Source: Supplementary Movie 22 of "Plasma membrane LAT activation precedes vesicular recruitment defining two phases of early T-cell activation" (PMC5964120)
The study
The authors film human Jurkat T cells dropped onto coverslips coated with antibody that triggers the T-cell receptor. They study signalling microclusters at the cell surface and intracellular vesicles carrying the SNARE protein VAMP7, a compartment that partly overlaps with the vesicular pool of the adapter LAT.

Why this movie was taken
It is a zoomed-in region of a live three-colour TIRF-SIM recording, which shows only the thin layer next to the coverslip at high resolution. Imaging was 5 min after initial stimulation, once the cell had spread. The cell expresses EMTB-GFP (marks microtubules), Halo-VAMP7 (vesicles) and Grb2-apple (marks active microclusters). No drug treatment is given. The colour key is not stated for this movie; by the filaments seen and the convention of the other movies, blue is probably microtubules, red VAMP7 and green Grb2. In the matching figure, a followed vesicle is marked by a grey sphere with a track coloured from blue (early) to red (late). Scale bar 0.5 µm; the printed clock runs from 00:00:00 to 00:00:19, read here as seconds.

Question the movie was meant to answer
How do VAMP7 structures behave over time in shape and position, and what relation, if any, do they have to the microtubules?

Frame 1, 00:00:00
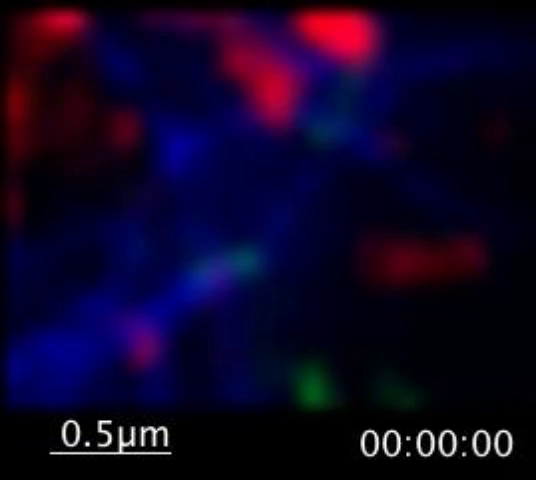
The system is the thin layer of cytoplasm behind the stimulated surface of a spread Jurkat T cell, where internal membrane traffic meets receptor signalling. Triggered receptors phosphorylate the adapter LAT, which recruits Grb2 into microclusters at the plasma membrane. Part of the LAT supply sits in vesicles, and VAMP7, a SNARE that drives membrane fusion, marks a compartment overlapping with that pool. In many cells kinesin and dynein haul such vesicles along microtubules; the movie probes whether VAMP7 structures here follow that rule, and whether they keep their shape. Marker identities are inferred, since no colour key is given.

Five minutes into stimulation, the VAMP7 compartment is already mixed in form: large, strongly labelled bodies about 0.4–0.5 µm long, small puncta near the resolution limit, and a fainter bar about 0.5 µm long, probably a tubule or several vesicles in a row. Microtubules form a loose, crossing mesh. One small VAMP7 punctum lies against a diagonal microtubule and the large bodies lie beside others. The bar has no clear microtubule beneath it, but a much fainter filament descends from the upper crossing and passes roughly 0.1–0.2 µm from its flank, nearest its thin end. Grb2 clusters are few, some over microtubules and two apart from them, so signalling is still active here. One frame shows proximity; attachment or transport needs motion.

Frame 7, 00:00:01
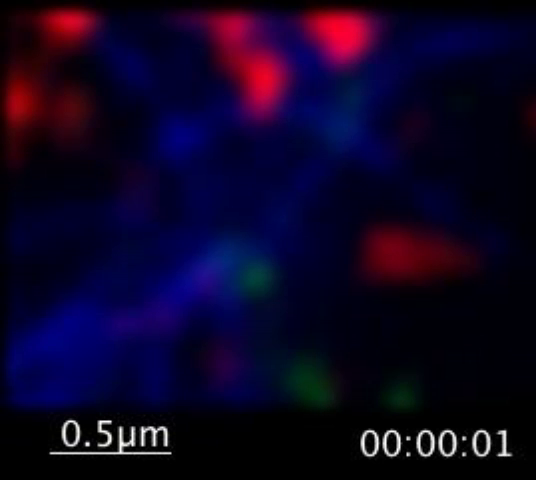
Within one second the VAMP7 compartment changes shape more than position. The bar has become a wedge, broad and more strongly labelled at one end and tapering at the other, while keeping its place and roughly 0.5 µm length. The faint microtubule descending from the upper crossing still passes about 0.1–0.15 µm from its flank without evident contact, so sliding along that track does not readily explain the change. Membrane and cargo are probably redistributing within a pliable tubule, though neighbouring vesicles shifting in depth or moving during SIM acquisition could look similar. The large central body also becomes more compact and two-lobed with little displacement.

Small VAMP7 structures turn over faster. The punctum beside the diagonal microtubule is gone; a faint streak now lies along that filament and a weak spot has appeared away from it. The punctum could have moved, left the TIRF layer or fused, so identity is lost. The main microtubules hold their layout, and the nearby Grb2 signal is now rounder, beside the filament, perhaps from microcluster remodelling.

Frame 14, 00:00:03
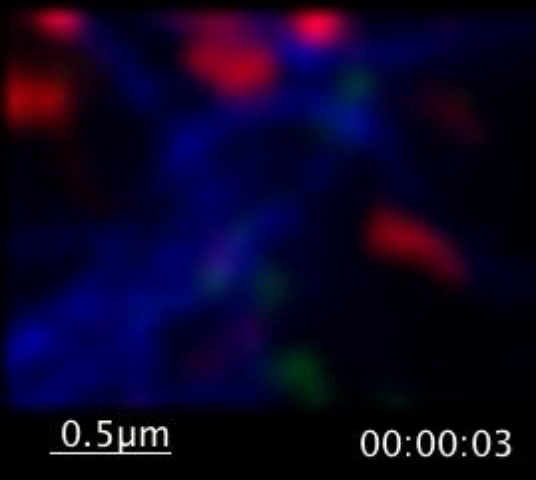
The elongated VAMP7 structure bends and pivots almost on the spot until it meets a microtubule. By 2 s the wedge has become a curved rod tilted by roughly 25°, and by 3 s it is more strongly labelled, still about 0.5 µm long with its centre hardly displaced. This continuity favours one flexible tubule over a row of separate vesicles. The faint microtubule descending from the upper crossing comes nearer at the same time: the gap falls to about 0.05 µm at 2 s and closes along the tapered half by 3 s, where tubule and filament are nearly parallel. The tubule may be aligning on the filament, or the filament may be swinging toward it; diffusion, cytoplasmic jostling or pulling through actin could also contribute.

The large central body also remodels, from an elongated two-lobed form to a broader, rounder and dimmer one, shifting only about 0.1 µm without following a filament. It may be rotating, rounding up or partly leaving the TIRF layer.

On the diagonal microtubule, weak VAMP7 briefly overlaps Grb2 at 2 s and persists as a faint streak at 3 s, suggesting contact but not sustained transport. One Grb2 cluster away from the filaments nearly fades while another sharpens beside a microtubule crossing, so microclusters turn over too.

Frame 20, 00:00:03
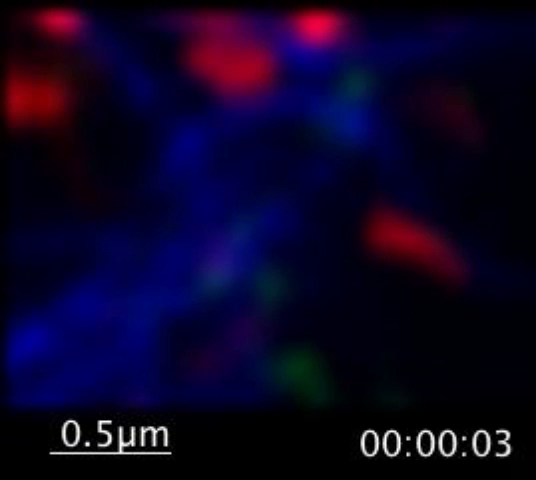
The system shows no resolvable change here: the clock stays at 3 s, and the VAMP7 structures, microtubules and Grb2 clusters all keep their shape and place. The differences are no larger than compression flicker, so this is most likely one recorded time point held on display. The stillness is therefore not evidence that the tubule has paused or become anchored.

The held view does refine the tubule's surroundings. The VAMP7 tubule is broader at one end and tapers at the other. A weakly labelled microtubule can be followed from the upper crossing to the tubule's upper flank, along its tapered half and on beyond the tip. The broad end hangs off this filament into a region with no clear track. Side-on contact over the tapered half is therefore likely, although a gap in depth would look the same. Whether the tubule follows that filament when it next moves would test whether the contact carries transport.

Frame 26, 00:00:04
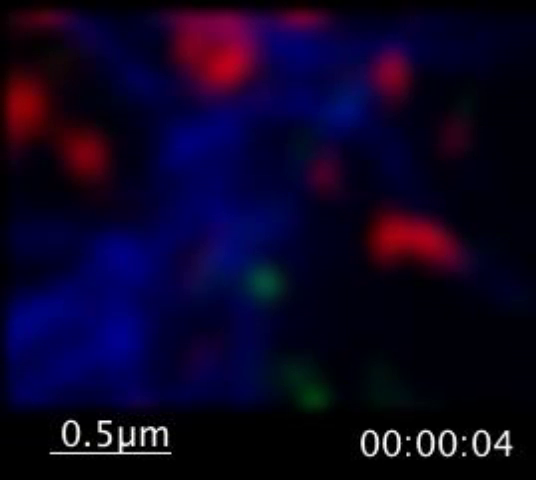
The VAMP7 compartment both bends and redistributes within one second. The tubule arches into a curved rod, its broad end thickening, while its tapered tip stays within about 0.05 µm of its former place, still lying on the weakly labelled microtubule. Bending around a nearly fixed tip fits a tether to that microtubule, but a flexible tubule drifting beside it could look the same.

Small VAMP7 vesicles appear in several places. One sharp punctum lies about 0.3 µm from the large body at the cropped edge, where only a faint tail was present; that body is now narrower. Fission from the body is plausible, though a vesicle rising into the TIRF layer is equally possible, and no clear microtubule joins them. Another punctum lies beside the upper microtubule crossing as a bright structure at the cropped edge nearly vanishes. That structure had been slipping out of the region since 1 s, so it need not be the punctum's source.

Grb2 fades near that crossing and sharpens into a compact spot beside the diagonal microtubule, where the VAMP7 streak has weakened, so their contact was brief.

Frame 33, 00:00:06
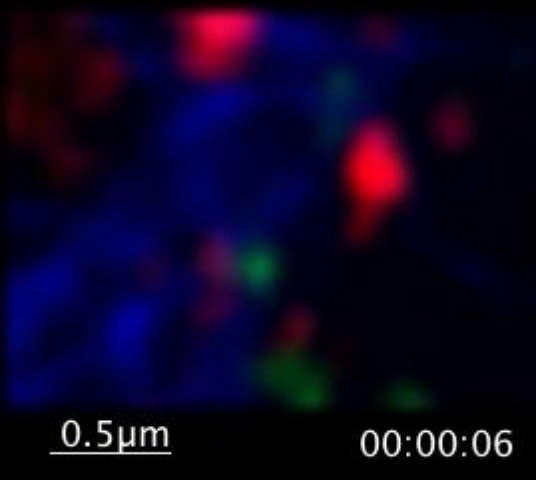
The VAMP7 tubule abruptly reorients and shifts along the microtubule it was touching. At 5 s its tapered tip still overlaps that weakly labelled filament; by 6 s a drop-shaped body with a short tail lies about 0.3 µm from the tubule's former centre, nearer the upper microtubule crossing and against a stretch of the same filament. The tail sits near the old broad end, so the tubule probably swung around with its head on the filament. A motor-driven pull toward the crossing is a good candidate, but the one-second gap hides the path. Total VAMP7 signal in the structure roughly doubles, so swelling is more than a regathering of visible membrane: more of it may have come down into the TIRF layer, another vesicle may have joined, or another body may have replaced it.

Near the cropped edge, the separate punctum and large body form one branched structure at 5 s, then dim patches at 6 s. The earlier suggestion of completed fission now looks weak; the structure may be fragmenting or leaving the TIRF layer.

A VAMP7 punctum persists on the diagonal microtubule beside a Grb2 cluster, close but not merged.

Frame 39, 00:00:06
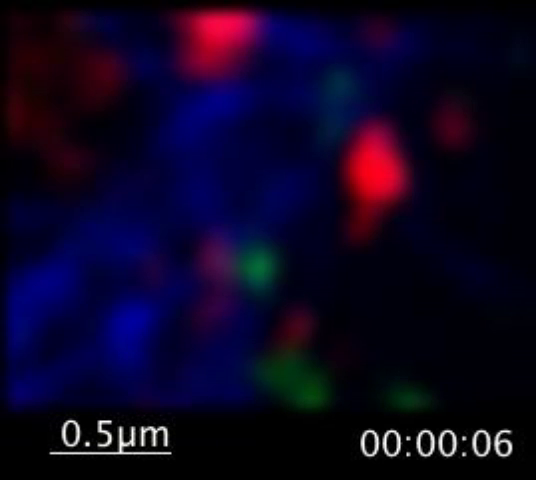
The system shows no resolvable change here: the clock stays at 6 s, and the VAMP7 structures, Grb2 clusters and microtubules all hold their shape and place. This is most likely one recorded time point held on display, so it does not show that the reoriented VAMP7 body has docked or paused.

The held view does bear on that body's identity and route. From head to tail it spans about 0.5 µm, close to the length of the earlier tubule, which fits one structure that swung around, though length alone does not prove it. The weakly labelled microtubule meets the flank of the swollen head and continues above it to the upper crossing, whereas the tail hangs off the filament at an angle. Head-first movement along that filament is therefore plausible, with the tail trailing, although contact in one plane does not show that a motor is engaged.

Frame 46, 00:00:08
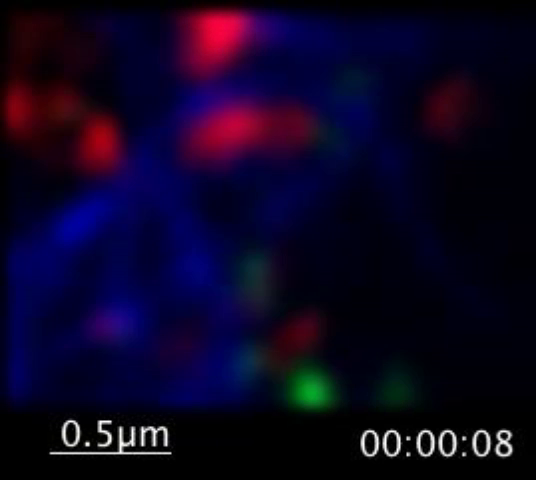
The VAMP7 tubule travels directionally with its swollen head in the lead, passing the upper microtubule crossing. The head advances about 0.35 µm and then 0.3 µm in successive seconds, leaving the weakly labelled filament and moving to the far side of the crossing. At 7 s the tubule stretches to nearly 0.7 µm, with a faint leading tip reaching the microtubules beyond and a thin tail still close to the filament it came from. By 8 s it has shortened to about 0.5 µm and its front lies against, partly over, a filament. A drawn-out tail behind an advancing head suggests pulling from the front, at a speed compatible with motors. The middle of the tubule spans a darker gap between filaments at 7 s, so the pull is best explained at its front, and actin-based pulling or drift remains possible.

The microtubules near the crossing also change layout, so the track itself may be moving. Elsewhere, dim VAMP7 patches resolve into two compact bodies, one beside a filament, while one Grb2 cluster compacts and another fades.

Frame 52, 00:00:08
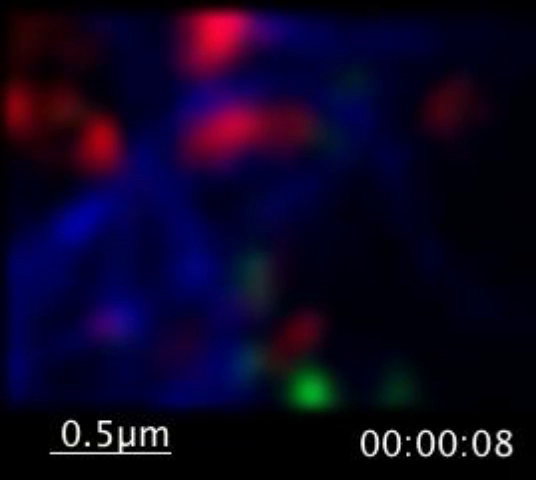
The system shows no resolvable change here: the clock stays at 8 s, and the VAMP7 structures, microtubules and Grb2 clusters keep their shape and place. This is most likely one recorded time point held on display, so it does not show that the travelling tubule has docked at the microtubule crossing.

The held view does qualify the account of that tubule. VAMP7 is concentrated in its front half and weaker in its rear half, with a fairly distinct step between them. One tubule with unevenly distributed cargo or a tilted rear would look like this, but so would two touching vesicles, so its continuity is less certain than I implied. Microtubule signal lies along one flank of the front, not beneath the whole length, which fits contact at the leading part. A very weak Grb2 signal adjoins the rear; that is proximity only and does not show delivery to a microcluster.

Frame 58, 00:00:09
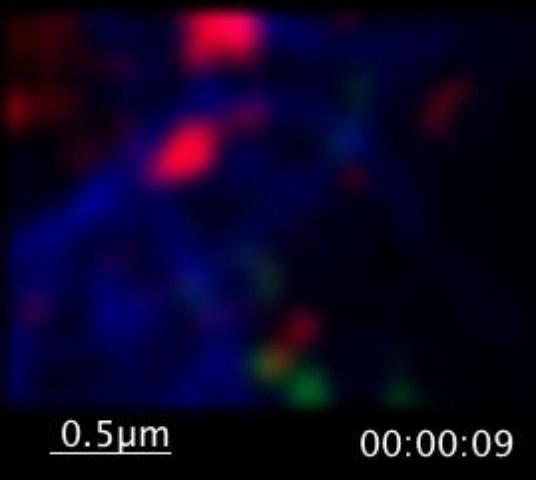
The VAMP7 tubule now runs in line with a microtubule, the best evidence so far for track-guided transport. Its front advances about 0.2 µm in one second and turns onto the descending limb of an arched filament. The arch can now be followed over its top, through the upper crossing and down toward the place where the tubule first touched a microtubule, so much of its route follows one curved track, or filaments laid end to end. VAMP7 gathers into a compact, strongly labelled front about 0.3 µm long; the fainter rear advances a similar distance, still joined by a weak bridge. Moving together favours a drawn-out tubule over two independent vesicles, though tethered vesicles could do the same. A motor pulling from the front is probable, but no motor is labelled. The compact body near the cropped edge fades at the same time; it may have left the TIRF layer or merged with the front, and no merging is seen.

Elsewhere, one end of a VAMP7 body now overlaps a newly strengthened Grb2 cluster beside the older, dimming one. This could be vesicle–microcluster contact, but neither fusion nor LAT delivery is shown.

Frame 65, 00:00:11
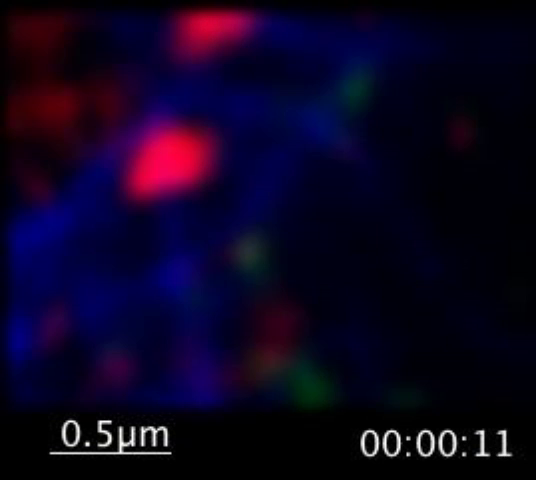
The VAMP7 tubule advances along the microtubule, then recoils, so its transport is not steadily one-way. By 10 s its front pushes about 0.25–0.3 µm farther along the filament, the strongly labelled part lengthens to about 0.5 µm, and the lagging rear stays joined as a hooked tail. By 11 s the front has drawn back about 0.15 µm and the tail has vanished into a broad, rounded body still touching the filament along one flank. The unbroken tail strengthens the case for one tubule over two tethered vesicles. Stretching and then shortening fits a motor pulling the front against drag or a rear tether and then letting go, with membrane tension rounding the body up; opposing motors or tilting out of the TIRF layer could look similar.

Elsewhere, the VAMP7–Grb2 overlap persists at 10 s and weakens by 11 s as both signals dim there, so lasting contact is not shown. A separate Grb2 cluster strengthens beside another microtubule.

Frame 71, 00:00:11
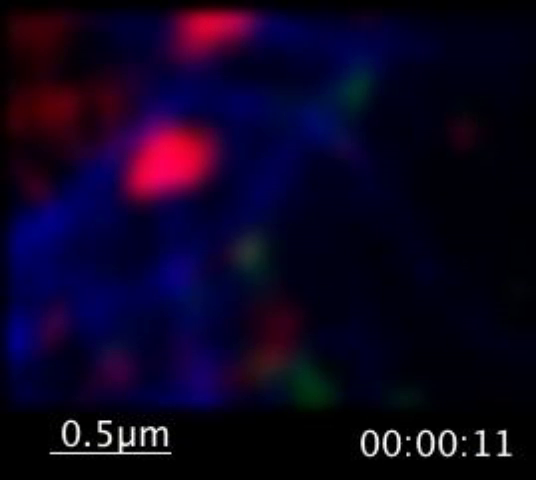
The system shows no resolvable change here: the clock stays at 11 s, and the VAMP7 structures, microtubules and Grb2 clusters keep their shape and place. This is most likely one recorded time point held on display, so it does not show that the recoiled VAMP7 body has settled or docked.

The held view does qualify how far that body has rounded up. It is egg-shaped rather than round, roughly 0.45 by 0.3 µm, tapering at one end, with its long axis nearly parallel to the microtubule along its flank. Membrane tension alone would favour a sphere, so the VAMP7 body may still be held or pulled along the filament, or may not have finished relaxing. VAMP7 and microtubule signals overlap only at that flank, which fits side-on contact, although a gap smaller than the resolution would look the same.

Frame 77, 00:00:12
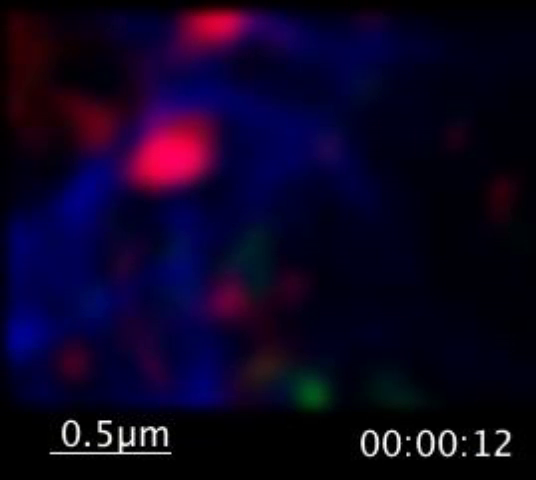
The large VAMP7 body pauses against the microtubule instead of recoiling further. Its centre moves only about 0.06 µm or less in this second, after steps of 0.2–0.3 µm during its run, and it stays egg-shaped, with a broad end and a tapered end. Its flank still overlaps the microtubule signal, while the filament beyond its tapered end shifts by roughly 0.1 µm. A tether or stalled motors could hold it there, but one quiet interval cannot separate these from simple drag, and the body need not follow the filament's movement.

The smaller VAMP7 structures keep changing. One dim elongated body gives way to two puncta about 0.25 µm apart with faint signal below them; it may have split, or other vesicles may have entered the TIRF layer. Another punctum appears away from any clear microtubule, so nearness to a filament is not universal.

Grb2 nearly disappears at the upper crossing and weakens beside the new puncta, yet sharpens in another cluster, so microclusters turn over individually.

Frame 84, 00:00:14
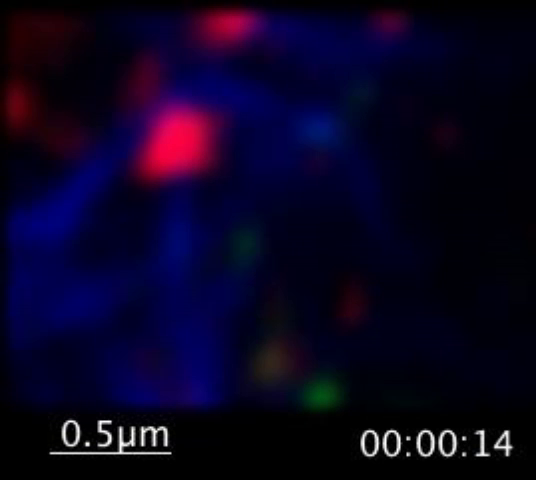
The large VAMP7 body stays held at the microtubules while its membrane keeps remodelling, extending the pause from one second to three. Its centre shifts only about 0.02–0.04 µm per second, yet it goes from egg-shaped to triangular at 13 s, narrow toward the filament, then to a skewed, four-sided form at 14 s. A second microtubule now clearly leads away from its opposite side, so the body sits where filaments converge. Pulling at more than one contact could hold it and draw out corners, but changing tilt within the TIRF layer could too. Straightened corners argue against simple rounding by membrane tension.

The small vesicles remain short-lived at this surface: the puncta near the lower filaments vanish by 14 s, and one appears away from any clear microtubule. An elongated one appears about 0.3 µm from the large body, with no budding seen.

VAMP7–Grb2 overlap persists at one microcluster from 12 to 14 s, suggesting contact for about two seconds, without showing fusion.

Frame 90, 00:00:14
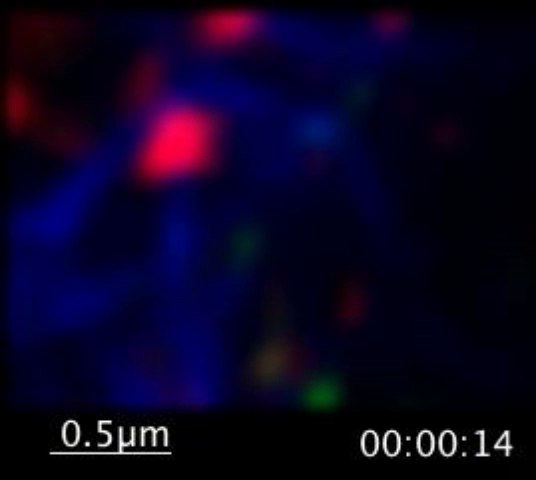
The system shows no resolvable change here: the clock stays at 14 s, and the VAMP7 structures, microtubules and Grb2 clusters keep their shape and place. This is most likely one recorded time point held on display, so it adds no time to the large body's pause or to the VAMP7–Grb2 contact.

The held view does weaken one suggestion, that pulling at several microtubule contacts draws out the large body's corners. Its upper flank overlaps microtubule signal and a second filament begins under its lower edge, but its most drawn-out corner points into the dark gap between two filaments. Tilt, an unlabelled tether or a filament too deep to detect could explain that corner better. The strongest Grb2 cluster has no VAMP7 over it, whereas the weaker one beside it does, so VAMP7 contact does not simply track Grb2 recruitment at this moment.

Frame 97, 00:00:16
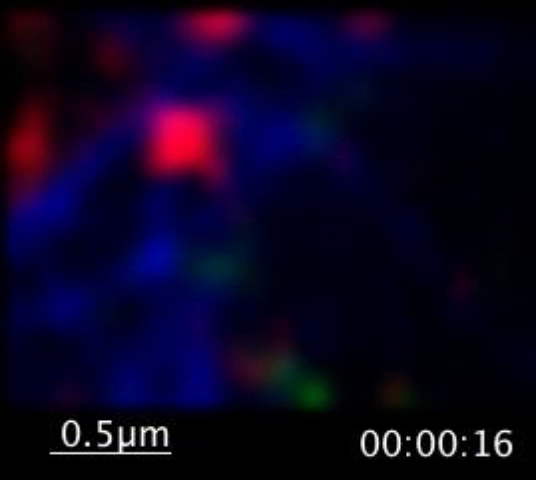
The large VAMP7 body stays held beside the microtubules but swaps one membrane extension for another, taking its pause to about five seconds. Its centre moves 0.05 µm or less per second. At 15 s it lengthens along the axis of the nearby diagonal microtubule; by 16 s that drawn-out corner has retracted, and a thin tail with a faint continuation leaves a different corner, with no clear filament beneath it. A held body with short-lived tubules fits local, changing pulls better than whole-body transport, though tilt within the TIRF layer could contribute. The microtubules rearrange too, one filament appearing at 15 s and fading by 16 s.

The edge VAMP7 body shifts its centre by only about 0.2 µm in two seconds but elongates, its leading end gaining about 0.3 µm until it touches the diagonal microtubule. The small vesicle near the large body draws away, leaving budding unproven.

The earlier VAMP7–Grb2 overlap becomes side-by-side contact, while a new overlap appears at 15 s and dims by 16 s. Another Grb2 cluster shifts toward a microtubule.

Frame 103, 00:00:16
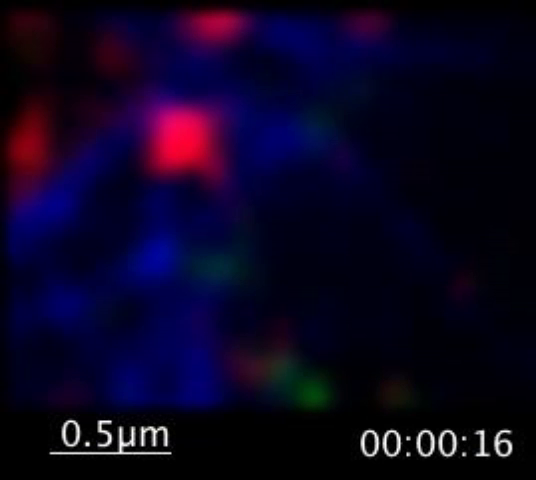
The system shows no resolvable change here: the clock stays at 16 s, and the VAMP7 structures, microtubules and Grb2 clusters keep their shape and place. This is most likely one recorded time point held on display, so it adds no time to the large body's pause and does not show that its new tail is stable.

The held view does sharpen where that tail lies. The VAMP7 body overlaps microtubule signal mainly along its upper edge, and a weak filament approaches the middle of its lower edge, whereas the tail leaves from a corner between filaments. This fits a body held on one side while membrane is drawn out elsewhere, probably by something unlabelled or too deep to detect, although tilt could look the same. The tail's faint continuation heads toward the general area of a weak Grb2 cluster but ends roughly 0.25 µm from its centre, so it shows no contact or LAT delivery.

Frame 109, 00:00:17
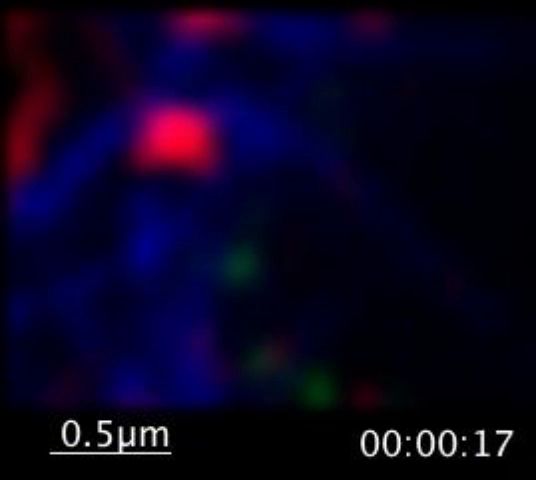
The large VAMP7 body stays held at the microtubules for about a sixth second, while its tail proves short-lived. By 17 s the tail has retracted and the body is a broad-based dome, its centre displaced by only about 0.03–0.05 µm. Repeated extension and retraction around a stable position supports local, transient pulling on an anchored body, though tilt within the TIRF layer remains possible.

The edge VAMP7 body draws out instead, into a curved tubule roughly 0.5 µm long, with its lower end still near the diagonal microtubule. Most of its length curves away from that filament, so pulling along it does not readily explain the elongation. A neighbouring spot becomes a faint streak pointing toward the large body, but no fusion is shown.

Grb2 nearly disappears at the upper crossing, while the weak cluster below the large body compacts about 0.1 µm farther from the microtubule. A small VAMP7–Grb2 overlap separates, again suggesting brief contact.

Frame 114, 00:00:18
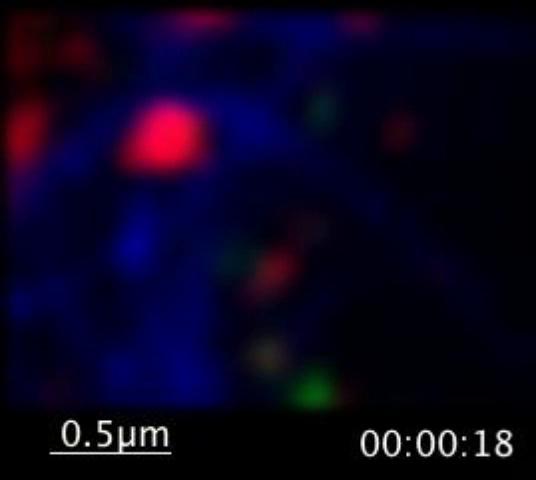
The large VAMP7 body remains held at the microtubules for about a seventh second while its membrane is reshaped again. Its dome becomes lopsided, drawing out toward the weakening diagonal microtubule. Its centre shifts only about 0.04 µm, as does the short microtubule segment below it, so the two may be moving together with the local cytoskeleton, although slight sample drift would look similar.

The edge VAMP7 tubule shortens to roughly 0.3 µm, with dim patches beyond its former upper end. It may have retracted, broken up or partly left the TIRF layer.

An elongated VAMP7 vesicle appears beside a fading Grb2 cluster, with no clear microtubule beneath it, so arrival from deeper cytoplasm is plausible. Grb2 strengthens in the lowest cluster and returns faintly near the upper crossing. The small VAMP7–Grb2 pair that had separated overlaps again, so my reading of one brief contact was premature: contact may be repeated, but neither fusion nor LAT delivery is shown.

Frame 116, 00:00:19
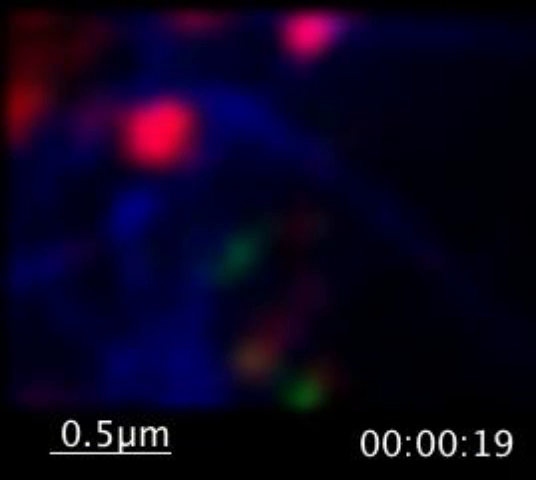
The large VAMP7 body stays almost in place for about an eighth second, and its membrane gathers into a compact form about 0.3 µm across. Its centre shifts only about 0.04 µm, while the microtubule segment below it shifts or relabels by roughly 0.14 µm. That mismatch weakens my suggestion that the two move together. The diagonal microtubule on one side has largely faded, so the body now sits near the end of the curved filament.

A strongly labelled VAMP7 body appears at the cropped upper edge against a microtubule, about 0.2 µm from an earlier dim patch. It probably entered from outside the region or from deeper cytoplasm, and its path is unseen.

The elongated VAMP7 vesicle disappears as faint streaks reach the small VAMP7–Grb2 pair, whose overlap persists; movement toward it is possible, but fusion is not shown. The Grb2 cluster it had lain beside strengthens without VAMP7 over it, while the one near the upper crossing vanishes.

Across the recording, VAMP7 structures remodel continually. The followed tubule appears to meet a microtubule at about 3 s, moves past the crossing and along an arched filament, then holds beside the filaments, whereas many small vesicles show no clear track.

